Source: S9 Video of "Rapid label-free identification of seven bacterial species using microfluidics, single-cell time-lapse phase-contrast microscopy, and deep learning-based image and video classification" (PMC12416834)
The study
The authors film live bacteria in a microfluidic "mother machine" chip and train neural networks on the phase-contrast images to tell species apart. Seven laboratory strains are used in the study: P. aeruginosa, E. coli, K. pneumoniae, A. baumannii, E. faecalis, P. mirabilis and S. aureus. The caption does not say which of them, or which experiment, is shown here.

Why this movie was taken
It shows the full raw procedure at one chip position, unstabilized and in grayscale. Vertical traps about 1.5 µm wide each have a physical stop at the top and open to a channel carrying growth medium. Dot patterns at the sides and middle are barcodes for locating traps. Phase-contrast frames come first (in the study, one every 2 min for 58-74 min; 100x objective). The cells are then permeabilized and given species-specific FISH probes, and four fluorescence channels follow: Alexa488, Cy3, Cy5 and Texas Red. Each species is coded by one channel or a pair of channels. No clock or scale bar is visible.

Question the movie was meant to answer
What happens to the contents of each trap during the phase-contrast period, and which traps give signal in each fluorescence channel?

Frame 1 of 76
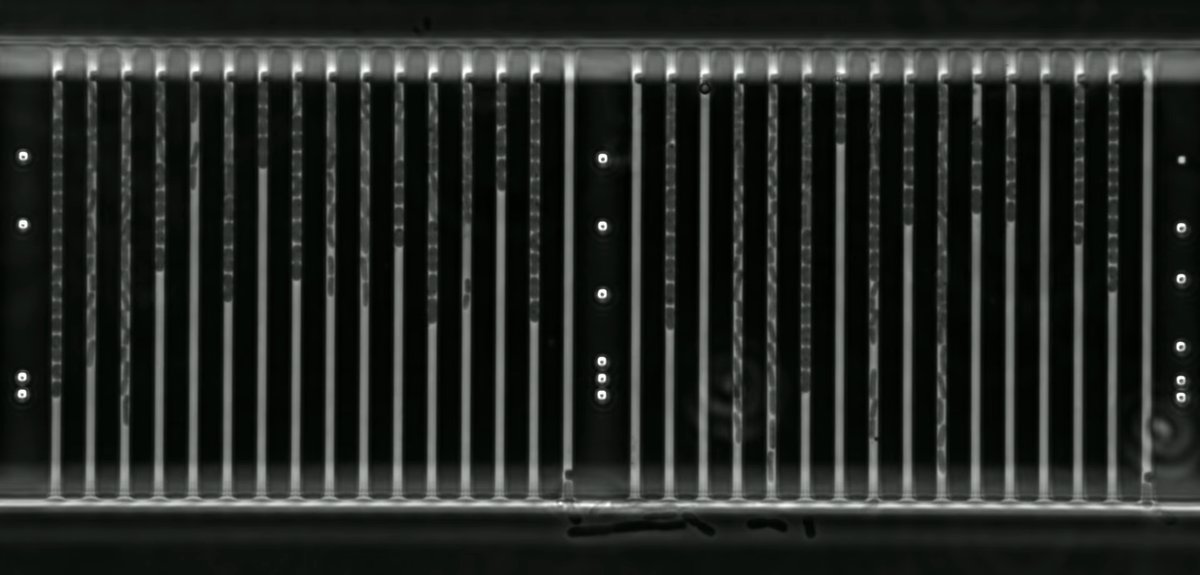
Bacteria of probably at least two species sit in narrow colonies, each trap isolating a small community for observation. The physical stop retains the cells, while medium from the open channel supplies nutrients. In mother machines generally, growth and division lengthen the column, pushing the outermost daughters toward the open end until flow carries them off. The phase-contrast series will show how fast each column grows and what shape its cells take; FISH probes against species-specific RNA, typically ribosomal, will then reveal identity, provided the cells stay in place through permeabilization.

Most traps are loaded, with phase-dark, dense cells packed against the stops, but unequally: some hold a few cells, others columns reaching nearly to the exit, and five hold no colony. Two of those five, at the ends of the groups, have their stop at the channel end, so cells cannot enter the trap; they look like built-in blanks.

Two packing styles suggest different cell widths. Broad cells span the trap and meet end to end at bright junctions, which may be division sites or touching poles; slimmer rods lie obliquely and overlap, leaving medium beside them. About ten traps hold both, slim or paler cells against the stop and broad ones outside them, and in one trap more slim rods lie beyond the broad cells. A column is therefore not necessarily one lineage, though morphology alone cannot name species. Dark elongated bodies just outside the traps are probably bacteria in the feeding channel. Growth cannot yet be judged from one frame.

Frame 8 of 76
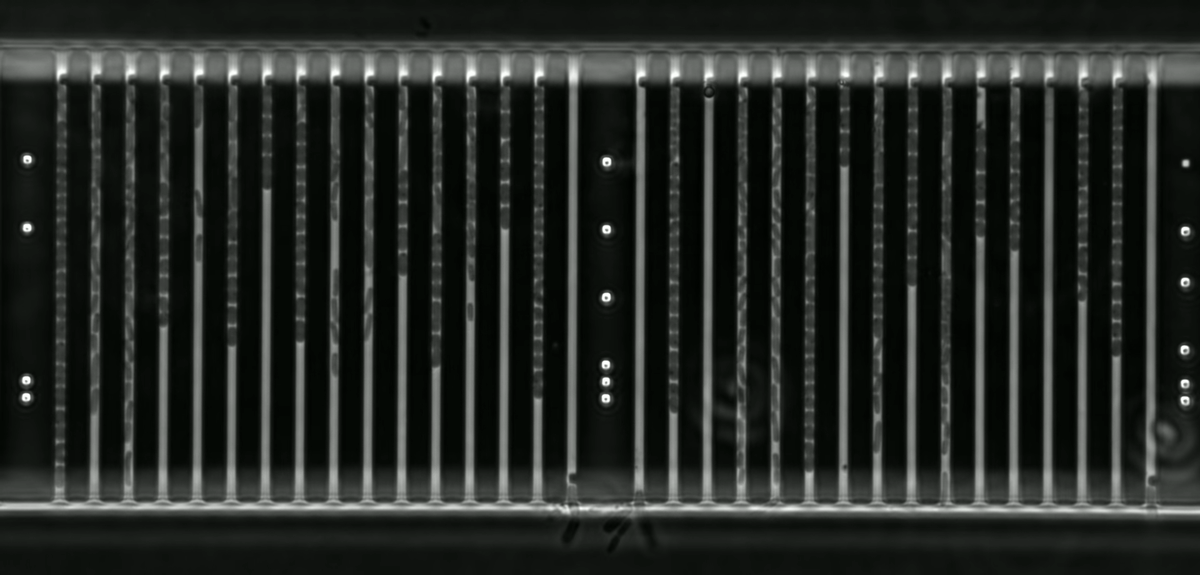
The bacteria are growing actively, and the blocked end converts each cell's elongation into outward movement. Fronts of the broad-celled columns advance steadily, and long columns advance further because every cell behind contributes growth. Wholly broad-celled columns lengthen by about 20-38%; at the study's 2-min interval, that implies mass doubling in roughly 30-54 min, mostly 35-40. Where broad cells sit outside slim ones, the whole column can lengthen by only 15-18%, yet the broad segment alone doubles in about 30-45 min. The slow fronts thus reflect inner slim segments that add little length, not slow broad cells. More bright junctions along several columns fit continuing division.

Slimmer rods do not simply follow growth. Some separate, leaving medium between them; in one trap, the outer cells rejoin the column and a single cell then drifts away. Loose fit, Brownian motion or motility could explain this. The longest columns have almost reached the exit and have little room left.

One trap without a colony gains a cell: at the latest time point a rounded cell from the channel has lodged in its mouth. The other four gain nothing. The elongated cells in the feeding channel have mostly been displaced, consistent with flow.

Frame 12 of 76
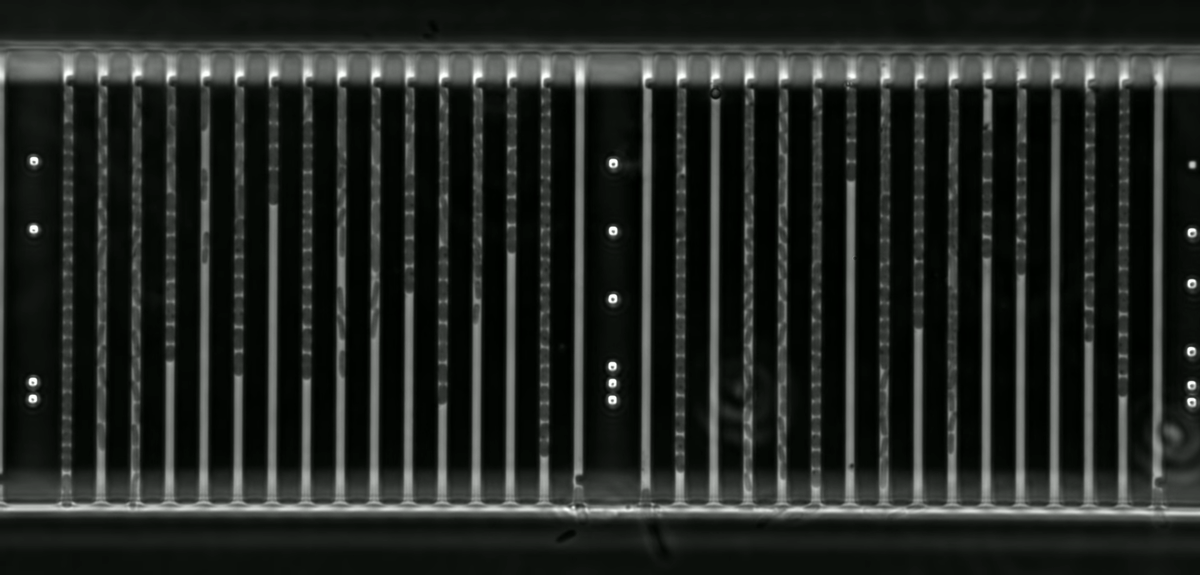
The broad-celled colonies keep growing under confinement, and each cell's elongation moves everything outward of it. Columns short of the exit advance at every time point; over four intervals the broad cells, measured apart from any slim cells behind them, lengthen enough to double in roughly 30-50 min at 2 min per interval. Slower whole-column figures come from mixed traps, and short columns give imprecise estimates.

The two longest broad-celled columns have now filled their traps and begin to shed. Their outermost cell reaches the mouth and is gone at the next time point, so the front sits farther in even though the junctions behind it have moved outward. From here their length reports the balance of growth and loss.

The slimmer rods shuttle instead. The solitary cell that had drifted away moves back several micrometres to rejoin its column, and neighbouring loose groups advance and retreat with little net gain. This reversal argues against steady washout and fits Brownian motion or motility; their outer position therefore poorly reports growth.

The cell lodged in the mouth of the formerly empty trap stays there, its inner end creeping inward. The other four empty traps remain without colonies, and fewer rods linger outside the central exits, consistent with clearance by flow.

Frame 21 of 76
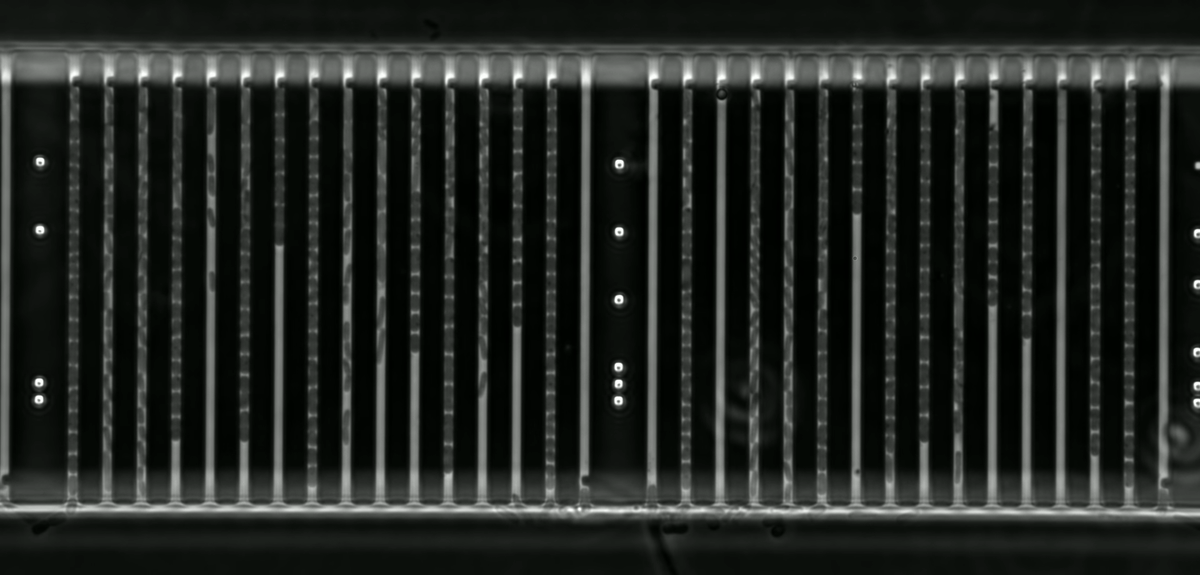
The colonies keep turning medium into biomass, and because the stop blocks the other way, growth leaves through the open end. Over nine intervals the broad cells, measured apart from slim cells behind them, double in about 33-44 min at 2 min per interval, in wholly broad and mixed columns alike. This longer window narrows the spread: whole columns that appear to need 50-60 min carry slim inner segments that extend little. About seven broad-celled columns have reached or nearly reached their exits, and the longest-filled ones keep losing an end cell and advancing again, so their length no longer reports growth.

In the trap where slim rods lay outside the broad cells, the growing broad segment pushes those rods to the mouth and out, showing how one population's growth can evict another.

The slim rods still shuttle: in the sparsest trap cells close up, then spread apart, and a pair that had moved as one unit comes apart, probably completing a division. Several other loose groups extend farther outward, so growth probably adds to the back-and-forth movement.

The cell lodged in the mouth of one formerly empty trap elongates slowly inward, so colonization from the channel has begun there; the other four stay empty.

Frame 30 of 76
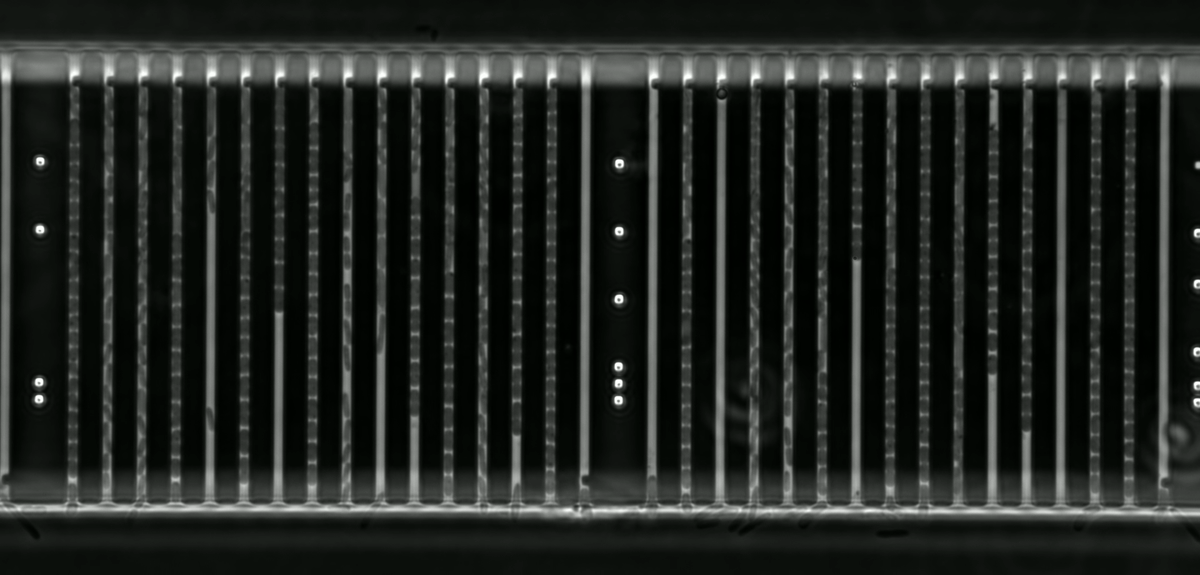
The system is shifting from filling traps to a growth-and-shedding steady state. Four more broad-celled columns have reached their exits, bringing most of the larger ones to the mouth. Their fronts creep outward, snap back by about one cell length, then advance again, in one trap twice, the cycle that began earlier in the longest columns. New growth pushes the outermost daughter to the mouth, where the feeding flow probably carries it off, so the front reports the balance of growth and loss.

In columns still short of the exit the broad cells keep lengthening steadily, doubling in about 32-41 min at 2 min per interval, much as before, so crowding and trap depth have not visibly slowed them. One such column looks slower overall only because slim cells occupy its inner part.

Slim rods leave less predictably. In one trap the outer rod detaches, moves outward in steps, with a pause, and comes to rest across the mouth, almost out. In the sparsest trap a lone rod has moved well outward.

The cell lodged in one formerly empty trap's mouth keeps elongating toward the interior. The four other cell-free traps stay empty.

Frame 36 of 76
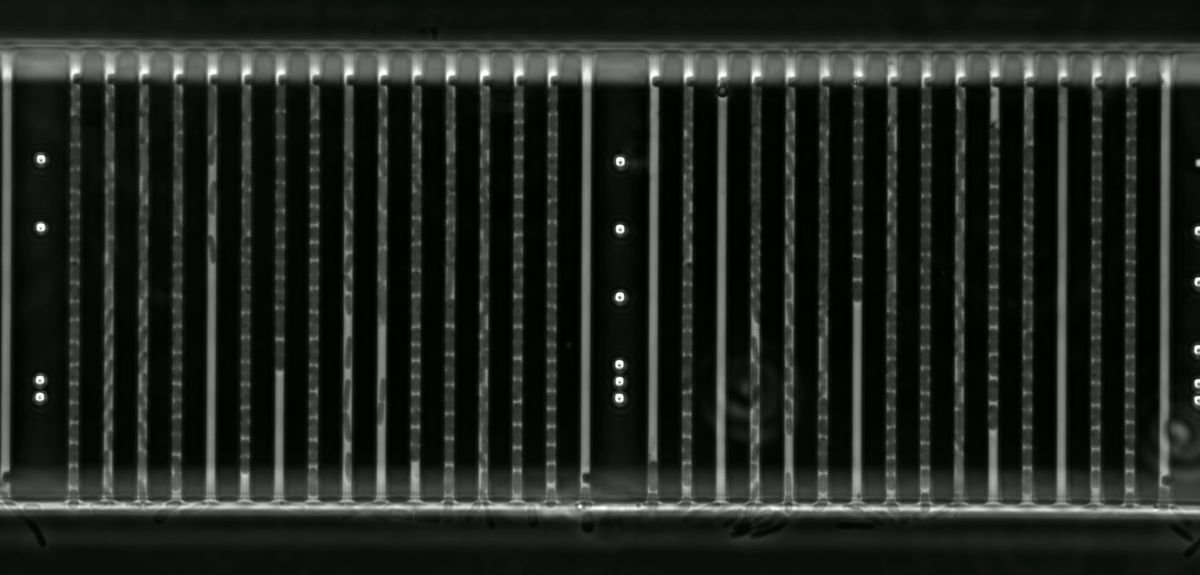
More colonies now reach the point where the trap exports cells as fast as it makes them. Two broad-celled columns that were short of their exits have grown to the mouth. In traps already full, fronts snap back by about a cell length while an elongated body appears just outside the same mouth, so the loss now looks like a daughter being pushed out into the flow. More bodies lie along the exits, probably shed cells in transit.

In four columns still short of the exit, the broad cells double in about 35-41 min at 2 min per interval, so neither crowding nor depth has measurably slowed them.

The formerly empty trap is being colonized from its mouth. The lodged cell lengthens inward faster than before and a bright junction forms across it, so it appears to be dividing into two; the inner daughter now points toward the empty interior.

In the sparsest trap the lone slim rod reaches the mouth and disappears, a clear escape, and the rod that had rested across another mouth has gone too. Behind it a detached rod moves outward step by step, more like directed drift than shuttling, while a junction forms at its middle, consistent with division. One packed slim-rod column opens a gap, confirming its loose fit.

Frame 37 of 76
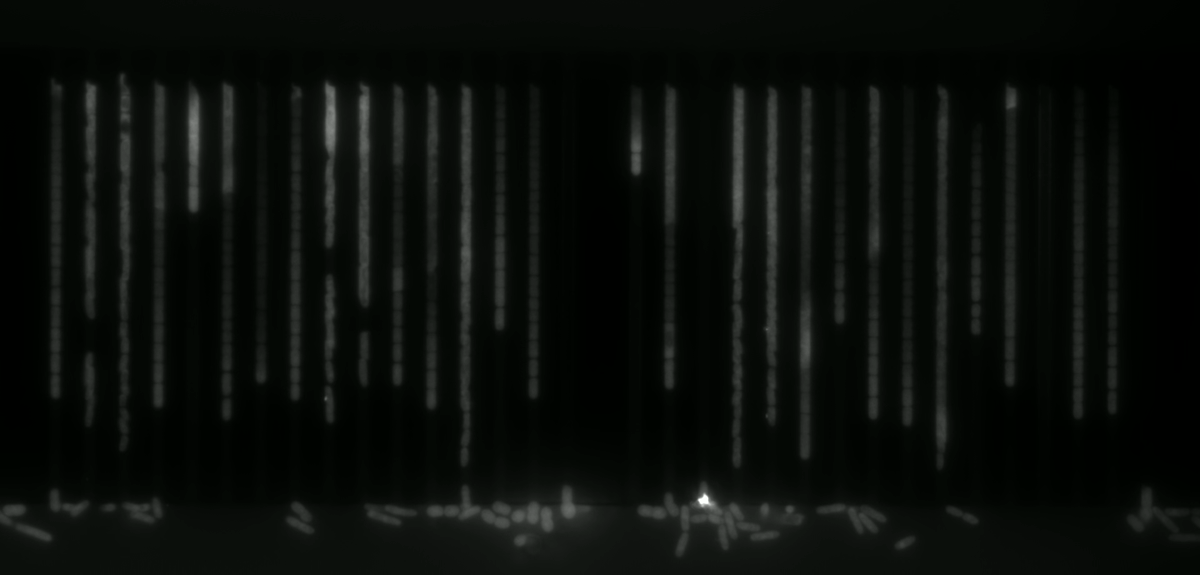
The live phase has ended: these cells have now presumably been fixed, permeabilized and probed, so this jump spans more than one growth interval. Columns that filled their traps now mostly stop about three-quarters of the way out, and bodies crowd the feeding channel, so outer cells were probably expelled during reagent exchange. General shrinkage is not the reason: two broad columns that never filled are 7-13% longer than before, perhaps from a few more minutes of growth, while a third is shorter by about three to four cells. Loose slim rods are packed toward the stop, suggesting flow or pressure pushed them inward.

Nearly every column emits in this first channel, probably Alexa488, but in grades: slim-rod columns are brighter, segmented broad-celled ones dimmer. The broad columns also brighten strongly from stop to mouth, which uniform autofluorescence would not explain; bound or retained probe fits better, and the other channels are needed. In several traps brighter inner cells give way sharply to dimmer outer ones at the change in packing, supporting two populations per trap.

Four traps without colonies stay dark inside. The fifth, colonized only at its mouth during the live phase, now holds a short bright column against its stop, about twice as long as the part visible before. Its cells were probably driven inward with others from the channel, though further growth may contribute.

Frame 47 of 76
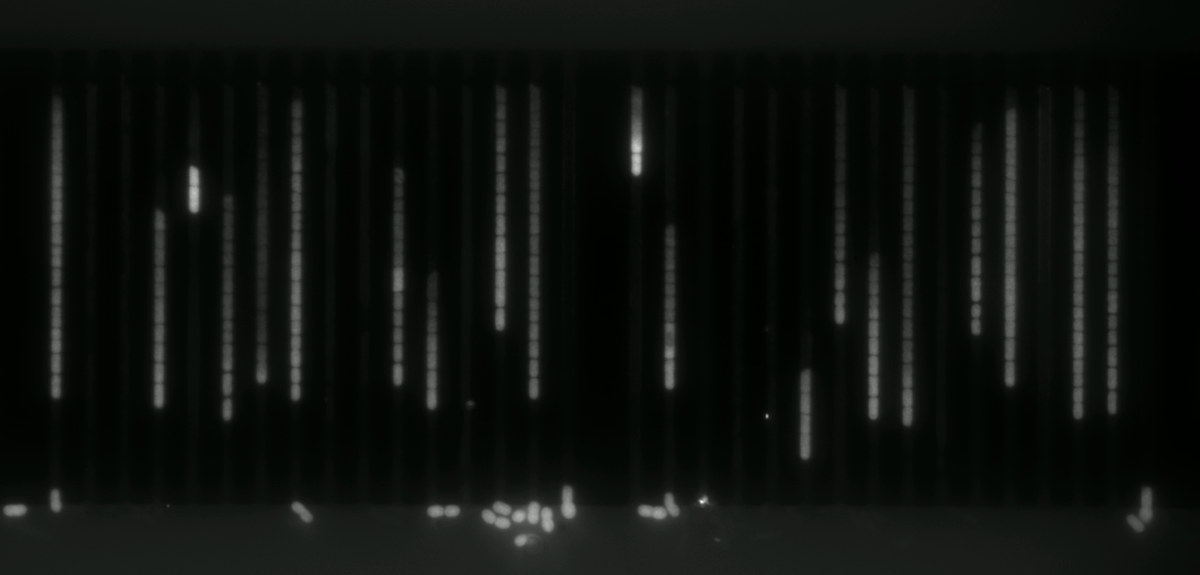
The broad, segmented cells have bound a probe that the slim rods have not, so the two forms are genetically distinct populations. In this second channel, probably Cy3, segmented columns and plump cells near the exits shine, while eight slim-rod columns and the longer rods in the feeding channel go nearly dark. The cells keep their positions, so the difference is label, not movement.

About eight other traps are clearly mixed: inner cells are Cy3-negative and the cells outside them positive, with an abrupt boundary matching the earlier brightness and packing steps. In seven, the same order was visible throughout live growth, so slim rods probably entered first and were sealed in by the broad cells. The eighth is the sparsest trap, which held only slim rods when live imaging ended; its two very bright outer cells must have entered afterwards.

Positive cells still vary in brightness. Outermost cells often outshine those near the stop, probably because probe or permeabilizing reagent reaches the blocked end poorly, although differing rRNA content is possible. Their first-channel signal follows the same cell-to-cell pattern almost exactly, at a constant fraction of the Cy3 signal. That argues against plain autofluorescence and fits a paired label or spillover between channels, so species names must wait for the remaining channels.

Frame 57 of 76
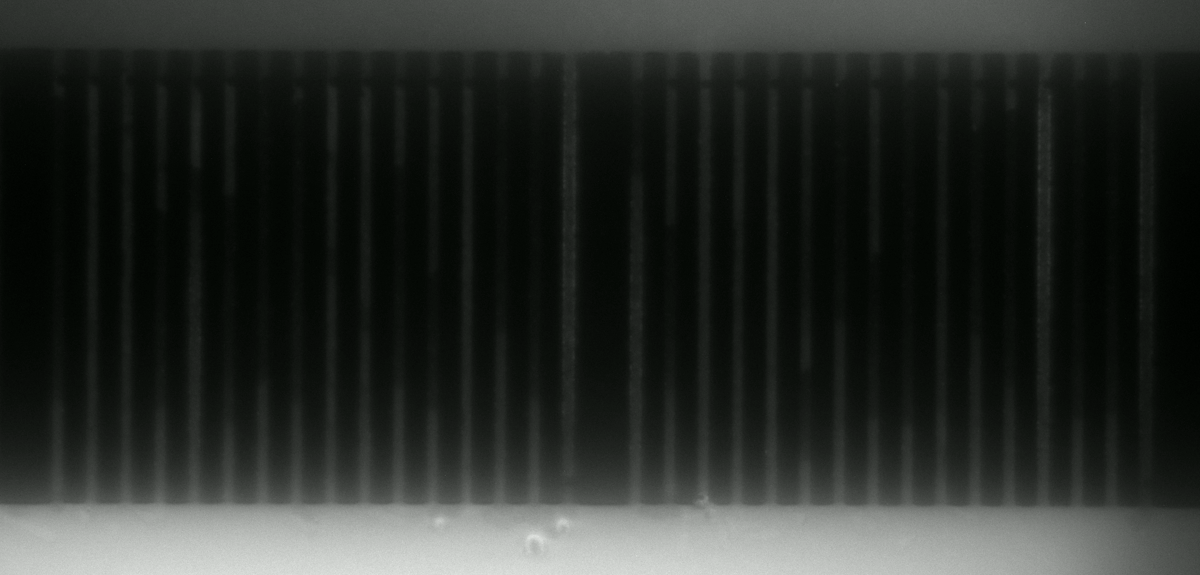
Neither bacterial form shows clear probe binding in this third channel, probably Cy5 by the listed order. The strongest glow comes from fluid-filled spaces: the feeding channel and, faintly, the open trap ends, probably unbound probe or background fluorescence with the contrast stretched.

The broad, Cy3-positive cells appear as gaps in that glow. Wherever they plug a trap, the glow stops at the column's edge and resumes in the fluid beyond, and one short column leaves a matching dark interval. They probably displace the fluid rather than carry the label, which argues against a Cy3-Cy5 pair.

The slim rods are harder to read. Their traps, and the inner slim-rod segments of mixed columns, stay faintly lit, but cell-free stretches glow similarly. Dye in the loose space around them explains this better than strong binding, although weak binding is possible. Alexa488, alone or paired with Texas Red, therefore remains the likelier code for the slim rods; the broad cells' possible Cy3 partners are now Alexa488 or Texas Red.

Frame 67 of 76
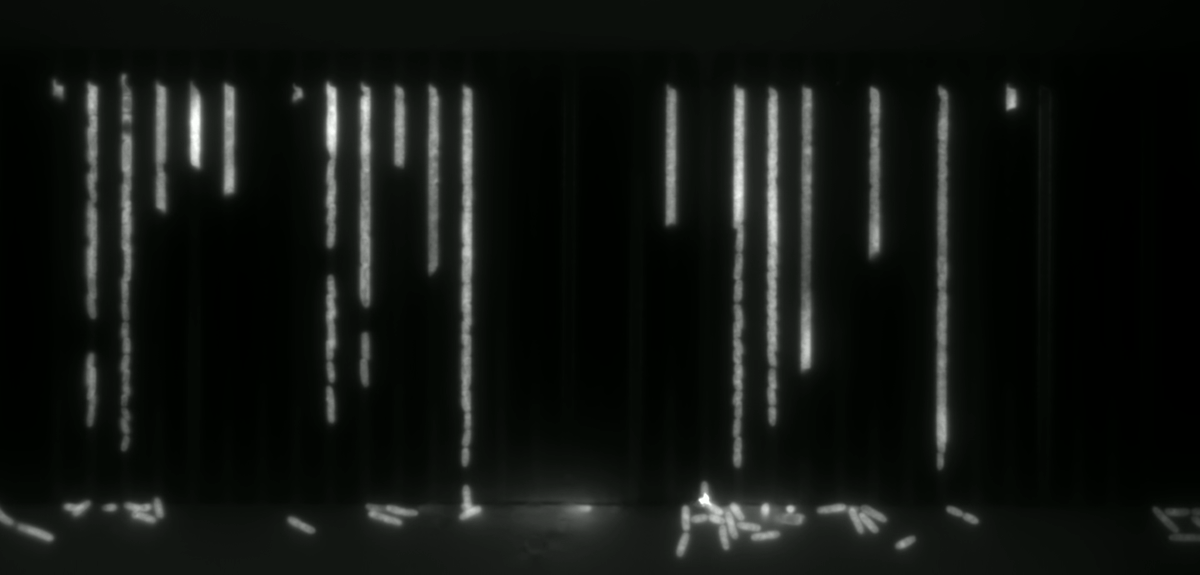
The slim rods now reveal their probe. In the fourth channel, probably Texas Red, the columns and inner segments that lacked Cy3 shine, while wholly broad-celled columns and the broad cells stacked outside the slim ones stay dark. The segments keep the same ends they had in Cy5, so this is selective binding, not movement. The rods' first-channel signal rises with their Texas Red signal, at about 0.4 of it, much as the broad cells' first-channel signal rises with Cy3. Stronger Alexa488 in the slim rods therefore does not by itself mark them as the paired species: Alexa488 could be a partner in both codes, or spill over into both. This supports two species, though names need the code table.

Eight columns appear wholly slim-rod, and eight have the mixed pattern. Three more traps, otherwise Cy3-positive, hold a small Texas Red-positive cell or remnant at the stop, so eleven traps carry both labels. The positive rods in the feeding channel match the longer Cy3-negative ones and are probably shed or displaced cells.

Several slim-rod columns are brightest near the stop, where rods overlap; denser packing probably contributes, and this probe clearly reached the blocked end.

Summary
In these traps bacterial growth becomes outward movement: the stop retains the innermost cells, elongating cells push their neighbours toward the channel, and flow removes whatever emerges. Times assume 2 min per frame. Tight columns of broad cells advanced while slim rods, loosely packed, also shuttled. The two longest columns filled their traps and began shedding cells by about 16-22 min (frames 9-12); by 58-70 min (frames 30-36) most large columns were full, their fronts creeping out and snapping back as daughters left. Broad cells doubled in about 30-45 min through most of the series, alone or stacked outside slim rods; three wholly broad-celled columns that never filled lengthened 3.2-3.4-fold in 70 min, a doubling time near 40 min.

The later frames show presumably fixed, permeabilized, probed cells. Most filled columns were shorter, but two unfilled ones were 7-13% longer and a third had lost cells, so expulsion rather than general shrinkage explains the loss. FISH then confirmed two populations: broad cells bound the Cy3 probe and slim rods the Texas Red probe, often within one trap.

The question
Growth, filling and shedding are clear (frames 1-36), and so is which traps signal in Cy3 (frame 47) and Texas Red (frame 67). Of 32 traps, nine hold only Cy3-positive cells, eight only Texas Red-positive rods, eight both in separate segments, and three a Cy3 column with a small Texas Red-positive cell or remnant at the stop; four lack colonies, two of them with their stop at the channel end. Nearly all columns glow in Alexa488 (frame 37), in proportion to their own second label: about 0.43 of Cy3 in broad cells and 0.41 of Texas Red in slim rods. In combinatorial FISH an adaptor can bind two detection probes (PMC9584937), so both could be Alexa488 pairs, but spillover or shared differences in probe access are not excluded. Cy5 shows no clear binding (frame 57). Channel names follow the listed order. The slim rods resemble the study's P. aeruginosa movie, a tentative match; the broad cells could be any of several species.

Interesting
First, mixed columns seemed to grow slowly (whole-column doubling often 55-70 min) only because their inner slim segments lengthened little; the broad segments kept pace with wholly broad columns. In three traps the boundary of the inner pale segment moved little in 70 min. Slim cells there may be slowed by confinement or may first fill loose space. I am fairly confident of the first part, unsure of the cause; segmenting single cells and growing each species alone would separate these.

Second, one empty trap was colonized while filmed. A cell lodged in its mouth between frames 7 and 8, grew inward and appeared to divide by about frame 34; a Cy3-positive column later lay against the stop. The sparsest trap, purely slim rods at the end of live imaging, later held two Cy3-positive cells as well. The related protocol drives fixative through the chip under pressure (PMC9584937), which could push cells inward. I am confident that cells moved or entered, less so about when. This could mislabel live traps; phase imaging throughout the exchange would test it.

Third, Cy3, and Alexa488 with it, often brightens toward the open end, while Texas Red in several slim-rod columns brightens toward the stop. Tight broad cells may block probe entry, whereas loose rods let it pass and overlap more deeply inside. rRNA differences remain possible. Longer hybridization, swapped dyes and a universal rRNA probe would distinguish these; confidence is low to moderate.

